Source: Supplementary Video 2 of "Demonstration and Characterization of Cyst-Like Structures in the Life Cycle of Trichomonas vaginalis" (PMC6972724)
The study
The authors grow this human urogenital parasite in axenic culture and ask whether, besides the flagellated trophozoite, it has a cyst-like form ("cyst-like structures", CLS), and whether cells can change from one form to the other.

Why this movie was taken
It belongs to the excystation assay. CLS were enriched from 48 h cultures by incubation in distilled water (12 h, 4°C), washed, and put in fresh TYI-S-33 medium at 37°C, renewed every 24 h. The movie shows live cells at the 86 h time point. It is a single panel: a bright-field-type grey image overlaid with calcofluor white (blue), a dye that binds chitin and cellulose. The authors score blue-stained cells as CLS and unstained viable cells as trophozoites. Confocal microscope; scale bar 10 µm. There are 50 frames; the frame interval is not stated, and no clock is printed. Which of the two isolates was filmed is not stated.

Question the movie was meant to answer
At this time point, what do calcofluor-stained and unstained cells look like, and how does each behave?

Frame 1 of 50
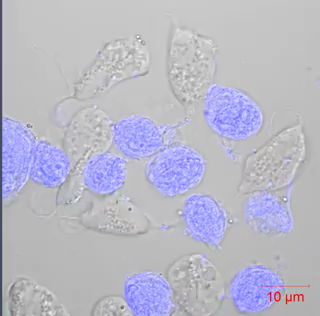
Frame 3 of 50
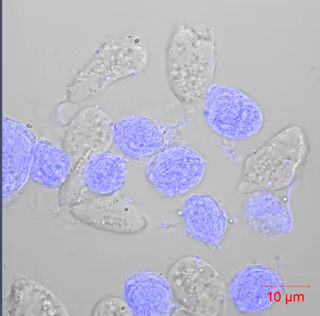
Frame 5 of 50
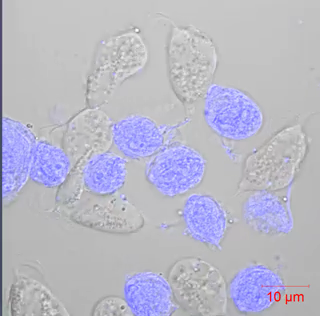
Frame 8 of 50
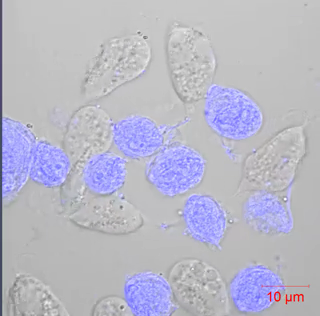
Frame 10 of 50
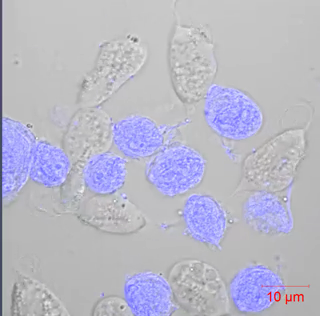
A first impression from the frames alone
A round cell without visible flagella or stain has a rearranging interior. Seen: granules and clear vacuoles change arrangement between sampled frames, with prominent rounded vacuoles late, while the outline stays round and in place and no flagella are resolved. It fits neither of the authors' two clear behaviours: it lacks stain like a trophozoite but is round and stationary like the stained form. Established knowledge: trichomonad pseudocysts can internalise flagella that keep beating. Inference: internal beating could stir this cell, or it may be a stressed trophozoite, a cell preparing to divide, or one with flagella out of focus. It could be an intermediate in either direction, but no conversion was seen.

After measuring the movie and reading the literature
"Odd" round parasite is probably a cropped trophozoite
One unstained parasite that looked round, still and without flagella is cut off by the bottom of the picture, looks drop-shaped rather than round in most frames, and moves inside about as much as six unstained neighbours, so nothing seen marks it as a form between cyst and swimmer, although its hidden end cannot be checked.

What could not be tested comes first. The hidden end of this cell is outside the picture, there is no tubulin label or viability dye, and the frame interval is unknown. Its identity is therefore an inference about one cell in one movie.

Trichomonas vaginalis is usually seen as a pear-shaped swimming cell. The source study claims a second, rounded form that stains with calcofluor. The first reader picked out an unstained cell that seemed to belong to neither class: round, still, without flagella, yet with a moving interior. That might suggest a cell caught between forms, with flagella beating inside.

The moving interior is real. Texture correlation is 0.69 between consecutive frames and 0.32 at ten frames, while 4 of 4 stained cells stay at 0.96 or above. No frame is duplicated and the stage does not drift. But six of six other unstained cells also move inside, with lag-1 values of 0.48-0.89 that bracket the target. In the 30-hour movie, 7 of 7 unstained cells measured move and 2 of 2 stained cells do not.

The odd features are weaker than they looked. The cell is cut by the bottom of the image, looks drop-shaped after the first few frames, and its upper edge moves by about 1.5 µm. Large vacuoles are present from the start. A granule row and a clear oval area point to the lower-right corner, somewhat as in one neighbour; I infer the flagellated end there. The authors' Supplementary Figure 3d appears to show the same field and crop, without revealing the rest.

Some results go the other way. The cell is rounder and more vacuolated than most neighbours, carries small blue specks, and has a larger, though untrusted, flow rotation (-26°). No flagellum was seen on it. In the 30-hour movie, a rounded unstained cell inside the field also shows no flagella, so cropping is not a complete answer for such cells.

One dark particle moved along the cell's edge for about 12 µm over frames 8-38. The tracking was guided by the path already seen, and flow from flagella could explain it. The cause is untested.

A rhythm test found nothing, but could not have excluded internal flagella. Cells with partly internalised flagella are already described in iron-starved cultures, so an intermediate would not be new in kind.

I conclude an ordinary, crowded and cropped trophozoite (about 70%), or a stressed live one (about 20%). A wider field, a stated frame rate and a tubulin label would settle it.

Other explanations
1. Stressed or rounding but live trophozoite (about 20%). For: large vacuoles, round in frame 1, rounded unstained cell in Video 1 (1 of 7 measured there). Against: it becomes more drop-shaped during the movie.
2. Pseudocyst or intermediate with internal beating flagella (about 5%). For: intermediates exist in the literature. Against: no line-like beating structure was seen. A spectrum of flow speed has no significant peak (p=0.24); this is uninformative, because frame interval is unknown, beating may be aliased and the test was not shown to detect visible flagella.
3. Dying cell with Brownian interior (about 3%). Against: outline changes, and interior motion resembles that of neighbours. The particle path does not decide it, since flow from neighbours' flagella could carry the particle. No viability dye.
4. Dividing cell (about 2%): no paired flagella or two nuclei seen, but part is hidden.
5. Stage drift or video coding as the cause of the motion: rejected; the adjacent stained cells, in the same frames, are static. Rolling of the whole cell may contribute and was not separated.

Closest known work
Nearest: PMC6972724 (source, opened): unstained cells pear-shaped and motile, stained cells spherical and still. Same division as measured here; this cell is not described in the parts read.
PMC5607515 (opened, keyword passages): iron-starved T. vaginalis become spherical with flagella at different stages of internalisation, slightly motile or non-motile; after return to medium about 10% are pseudocysts or intermediates. Intermediates are therefore known; it differs in trigger and in showing the flagella.
PMC13750659 (opened, keyword passages): pseudocysts are smaller, round and immotile; unequivocal reversion remains to be documented; chitin stain has been reported on apparent trophozoites.
PMC13332039 (opened, keyword passages): T. foetus forms with graded calcofluor staining; different species.
Internal beating (Pereira-Neves 2003) is known to me only as cited in the source paper.
Left as new: nothing about cell form. The edge particle (n=1) had no match in one search, which does not establish novelty.

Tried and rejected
Radial tracking of the full outline failed on neighbours and the bottom border; rim-brightness tracking jumped between rim and vacuole edges, so only the apex value is used, and the drop shape rests on the eye. Total flow rotation not trusted. Periodicity test uninformative. At the lower edge, a dark line or fold outside the outline in frames 1-3 and an arc at lower left in frames 2-3 could be flagella or cell edge; not claimed. Searches for internal beating and surface particle transport found no closer paper.

